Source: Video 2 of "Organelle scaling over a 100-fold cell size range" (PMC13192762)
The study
The authors use the polymorphic fungus Aureobasidium pullulans, whose yeast-form cells vary widely in volume and can hold one or many nuclei, to ask how the content of several organelles relates to cell size. Cells can switch between cycles with budding and nuclear cycles without budding.

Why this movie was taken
It is the time-lapse for the endoplasmic reticulum (ER), following an individual living cell. The strain (DLY24944, EXF-150 background) expresses Sec61-GFP, an ER marker that also labels the nuclear envelope (cyan), and 3xmCherry in the cytosol (magenta), used to outline the cell and measure its volume. Cells were mounted at low density under an agarose pad at room temperature, with no drug treatment. Single panel; each frame is a maximum intensity projection of a spinning-disk confocal Z-stack (17 slices, 0.7 µm apart). Images were taken every 10 min; the printed clock runs from 0 to 460 min. Scale bar 5 µm.

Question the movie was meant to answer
How do the amount and arrangement of ER in a cell behave over time, relative to cell volume and the cell cycle?

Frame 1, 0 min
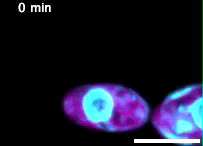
This is a living yeast-form cell of *Aureobasidium pullulans*, whose ER is one continuous membrane system: the nuclear envelope, the cortical ER beneath the plasma membrane, and strands linking them. Sec61 is a subunit of the translocon, which passes newly made secretory and membrane proteins into or across the ER membrane, so Sec61-GFP reports where this membrane lies and roughly how much there is. Cytosolic 3xmCherry fills the cell and reports its volume. As a cell grows and buds it must make more ER and pass some to each daughter, and in budding yeasts generally ER enters the bud early, before the nucleus divides. The movie asks whether ER content keeps pace with volume through such cycles, or rises in steps.

The complete cell, about 6.5 µm long, has no visible bud and one nucleus, set off-centre. Its intact, rounded Sec61 envelope suggests interphase, probably before budding, though one frame cannot fix the stage. Most Sec61 signal is at this envelope, with fainter ER along the cortex and in the cytoplasm. Small areas poor in mCherry are probably vacuoles or other organelles. The neighbour, partly out of view, carries brighter cortical stretches and a dense internal patch, so ER arrangement already differs between cells.

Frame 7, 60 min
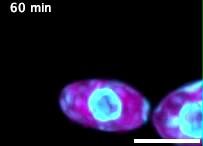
The cell spends this hour growing without budding, and its nucleus stays single and undivided. It enlarges gradually, by about 5% in length and somewhat more in width, while the nuclear envelope stays about 2.5 µm across. This fits continued interphase growth, probably in G1, though Sec61 cannot show DNA replication.

The nucleus moves from its off-centre position to mid-cell by about 30 min and stays near there, probably positioned by cytoplasmic microtubules. Meanwhile, the peripheral ER is remodelled between successive frames: cortical patches come and go, and strands briefly join the envelope to the cortex at 10 and 40 min. By 60 min both poles carry clearer cortical ER than at the start. This may reflect redistribution as well as new membrane; the projection cannot separate them. The pole patch is not evidence of a bud site.

In the neighbour, the dense ER patch shrinks and lies against the nuclear envelope by 60 min, perhaps merging with it.

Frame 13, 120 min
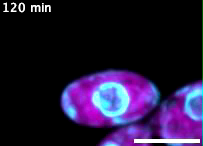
The tracked cell keeps growing without dividing, so this remains interphase. It lengthens by roughly 7% and widens by about 10%, a volume gain of about 30% against 20–25% in the first hour, as expected if growth is roughly exponential. Its single nucleus stays near mid-cell with an intact envelope only slightly larger, if at all. Cortical Sec61 patches still shift between frames; at 120 min they are bright at one pole and where ER meets the envelope. Peripheral ER may be expanding, but one bright frame does not show a lasting step.

The neighbour is probably further along. A small mCherry-filled body emerges beside it around 70–80 min, enlarges, and carries Sec61 patches by 100 min, consistent with a bud inheriting ER; in this species cortical ER enters soon after bud emergence and the nuclear envelope follows only at anaphase (PMC13131616). By 120 min a bright, envelope-like edge appears in it while the neighbour's nucleus looks smaller, suggesting nuclear division, although cropping hides the neck and division itself.

The neighbour's dense ER patch separates again at 70–80 min, so its apparent merger at 60 min was not lasting.

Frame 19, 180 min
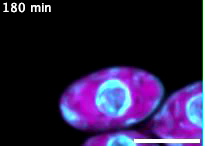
The tracked cell is still in interphase, enlarging for a third hour without a bud or nuclear division. It gains roughly 6% in length and 10% in width, about 30% in volume, while its nuclear envelope stays near 2.7–2.8 µm across. The envelope is angular or drawn to small points at 150–160 min, probably where ER sheets or tubules join it, but stays closed around one nucleus.

Much of the cortical ER is still rearranging: a bright patch on one shoulder at 160 min is gone by 170. The patch at the opposite pole, however, recurs at much the same place throughout the hour, suggesting a more stable ER domain there. No outgrowth accompanies it. Total ER may be rising with volume, but patch brightness cannot establish that.

The smaller body beside the neighbour enlarges and contains a rounded Sec61 envelope by 180 min, strengthening the case that it is a daughter with its own nucleus. In the neighbour, a small ER-bounded ring at 150 min has vanished by 160, so it is not evidence of a second nucleus.

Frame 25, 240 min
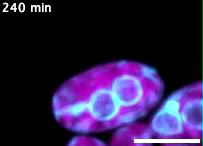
The tracked cell divides its nucleus without budding, becoming binucleate. The single envelope first enlarges, from about 2.7 to 2.9–3.0 µm across by 190–210 min. By 220 min two compact envelopes, about 1.5–1.8 µm, have replaced it, with a fainter Sec61-bounded lobe tapering between them; it is gone by 230. It may be a discarded middle of the parent nucleus: in *Aspergillus nidulans* the envelope is cut at two points, leaving a central body that holds the nucleolus (PMC4492595). The first note's expectation of budding was wrong for this cycle.

Projected Sec61 outside the two envelopes rises by about 45% at 220 min, counting the lobe and brighter polar ER, then falls back by 260. Parent envelope membrane therefore probably passes through other ER while the daughters regrow, reaching 2.2–2.4 µm by 230. The polar ER is a dense wedge at 230 and a strand to one envelope at 240. mCherry within the nuclear outlines rises from about two-thirds of the cytosolic level at 210 to near parity at 220–230, hinting that the barrier opened in mitosis. Cell length still rises about 8%.

A second small body appears beside the neighbour from about 200 min, probably another bud. The neighbour's large nucleus gives way to smaller envelopes after 220, and by 240 it shows two.

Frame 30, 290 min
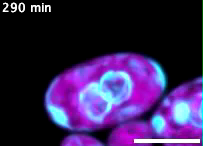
The tracked cell is now in a binucleate interphase, growing without a bud. It lengthens by about 10% and widens by about 7%, roughly 25–30% in volume. Its daughter nuclei expand from about 2.2–2.4 to 2.4–2.6 µm across, so nuclear envelope area is still rising and nuclear volume roughly keeps pace with the cell. The nuclei move apart and back together twice, reaching their widest separation at 270 min, and lie against each other by 290. They are probably moved by microtubules. Each keeps its own outline, so this looks like contact or overlap in projection rather than fusion.

The thick ER strand from the persistent pole still reaches one envelope at 250 min but has lost that link by 260. A compact cortical patch then brightens at that pole by 280 and enlarges by 290, as cortical ER also builds up at the opposite pole. ER may be redistributing outward, with some new membrane, but neither patch yet marks a bud.

In the neighbour, dense ER masses merge or overlap at 270 min. By 280 a compact mass lies in the adjoining second small body, near its junction with the neighbour, while another stays in the neighbour. ER may have been passed into a bud, though its transfer was not seen.

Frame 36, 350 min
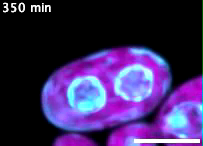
The cell remains in binucleate interphase, adding volume without a bud or another nuclear division. It gains about 8% in both length and width, roughly 25% in volume. Its two nuclei grow about in step with the cell, reaching about 2.8–2.9 µm across, so each now nearly matches the parent before division and together they still fill about an eighth of the cell. They enlarge together, probably by importing protein from shared cytoplasm, and envelope area rises by roughly a quarter. This growth must draw on new ER membrane or existing peripheral ER.

A bright ER wedge joins the touching envelopes at 300–310 min. The nuclei part by 330, meet again at 340 and separate widely by 350, which rules out fusion.

At the persistent pole, the compact ER patch spreads into a cortical crescent, then disperses by 340 min. The patch therefore did not mark a bud, and that ER domain is less stable than I suggested earlier. Dense ER appears against the nearer nucleus at 350, possibly redistributed membrane, though its transfer was not seen.

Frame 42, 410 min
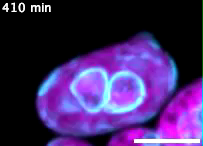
The binucleate cell begins polarized growth at a bud-like bulge, so this cycle, unlike the last, combines it with whatever the nuclei do next. The bulge rises on the shoulder facing away from the neighbour at about 370–380 min and is still only about 1 µm tall or less at 410. Cytosolic mCherry fills it first; Sec61 is barely detectable in it at 380 but clear at 390–400, and lines its flank by 410 with ER gathered beneath. ER thus enters within 10–20 min and before any nucleus, as in normal buds of this species (PMC13131616). The mother still lengthens by 8–9%, about 30% in volume.

Both nuclei change together at 410 min: their envelopes become thinner, smoother and less round, and enclose more area. mCherry inside jumps from about three-quarters of the cytosolic level at 400 to about 1.3 times it, in both nuclei. Cytosol lying above and below could not raise it past the surrounding level, so the nuclear barrier has probably loosened at synchronous mitotic entry, although no division is visible yet. Thick ER on the envelopes, including the dense patch seen at 350, may have spread into the enlarging surface. Through 390–400 bright ER links the nuclei, which end pressed together but separately outlined.

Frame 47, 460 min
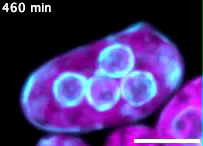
Both nuclei divide together, making the cell tetranucleate and supporting synchronous mitotic entry at 410 min. Four closed envelopes, about 2.2 µm across, are present by 420 min. Sharing one cytoplasm, the nuclei probably received the same cell-cycle signals. Together they start with about the parents' envelope area but less enclosed volume, then expand to about 2.5 µm by 460. mCherry in their interiors falls at once from well above the cytosolic level to about that level or slightly below, as expected if the nuclear barrier is re-forming, though one outline still looks mCherry-rich at 460. They regroup repeatedly, yet all four remain in the mother.

A dense ER mass and strand at 420, then a wedge and hooked strand at 430, may be surplus parental envelope or reorganizing ER. They are gone by 440, as cortical ER builds at the poles. The first division was followed by similar dense ER, so this may belong to each mitotic exit.

ER fills and caps the bulge at 430–450, but no neck forms, and by 460 it has broadened into the mother's shoulder. The bulge was therefore probably transient or abandoned polarized growth. The cell lengthens by about 15%, partly through reshaping, and gains roughly 30% in volume.

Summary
The ER forms one membrane system of nuclear envelopes, cortical ER and linking strands, which a growing cell must enlarge and rearrange. The tracked *A. pullulans* cell runs two nuclear cycles without completing a bud. From 0 to 210 min it grows with one nucleus, while cortical Sec61 patches shift between frames. Its nucleus divides between 210 and 220 min, and the compact daughter nuclei swell from about 1.6 µm to 2.8–2.9 µm by 350 min. A bulge rises from 370–380 min. Both envelopes thin and enlarge at 410 min, and four nuclei are present by 420 min, so the two divided together, 200 min after the first division. The bulge gains ER but broadens into a pointed shoulder by 460 min. Over the movie the cell lengthens from about 6.5 to 13 µm and nearly doubles in width, gaining about sevenfold in volume, roughly one doubling per 160 min. ER moves repeatedly between envelopes, strands and cortex, with clear polar cortical ER at the end.

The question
This movie answers partly. Projected Sec61-GFP in the cell rises about threefold from 180 to 460 min (volume 3.6-fold, projected area 2.4-fold), gradually and with no doubling at either division, so ER content rises with volume rather than in steps. The exact proportion is not established: a maximum projection hides overlapping ER, and envelopes saturate in early frames. Envelope area rises four- to fivefold from one nucleus (0 min) to four (460 min), less than volume, as expected for a surface. Arrangement clearly follows the nuclear cycle: envelopes enlarge in interphase, then are partitioned at 210–220 and 410–420 min, with transient dense ER afterward. At the first division Sec61 outside the envelopes rises by about 45%, then falls back by 260 min as the daughters regrow. Cortical patches also change within interphase, independent of division. One cell cannot establish a scaling law, and no completed bud tests inheritance.

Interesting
1. Total nuclear volume stays near an eighth of cell volume before the first division (210 min), in binucleate interphase (240–400 min), and probably with four nuclei at 460 min. Cell volume may therefore set total nuclear volume whatever the nuclear number, as argued for other cells (PMC6820586). I am moderately confident: diameters come from projections, and the ratio looks higher at the start, where saturation inflates the nucleus. Segmenting nuclei and cells in 3D across many cells, and blocking nuclear export or lipid synthesis, would test this.

2. Both nuclei fill with mCherry at 410 min, from about 0.75 to 1.3 times the cytosolic level, and lose the excess by 420, which suggests a synchronous, partly open mitosis, as in *Aspergillus nidulans* (PMC4492595). Synchrony is fairly secure at 10-min resolution; barrier loss is likely but seen in one frame. Single-plane imaging every minute with NLS, nucleoporin and nucleolar reporters would test it, and could show whether the lobe at 220 min and dense ER at 420 min are discarded envelope.

3. The bulge starts before mitosis and never forms a neck, so budding may have been started and abandoned, perhaps through weak polarity or contact with neighbours. Contact is not required: in the study's mitochondrial movie an isolated cell raises a similar nub by about 100 min that merges into a pointed pole, and a bud appears at that end hours later. I am unsure, as this cell could still bud too. Longer movies with Cdc42-activity and septin markers, in isolated and crowded cells, would distinguish these.

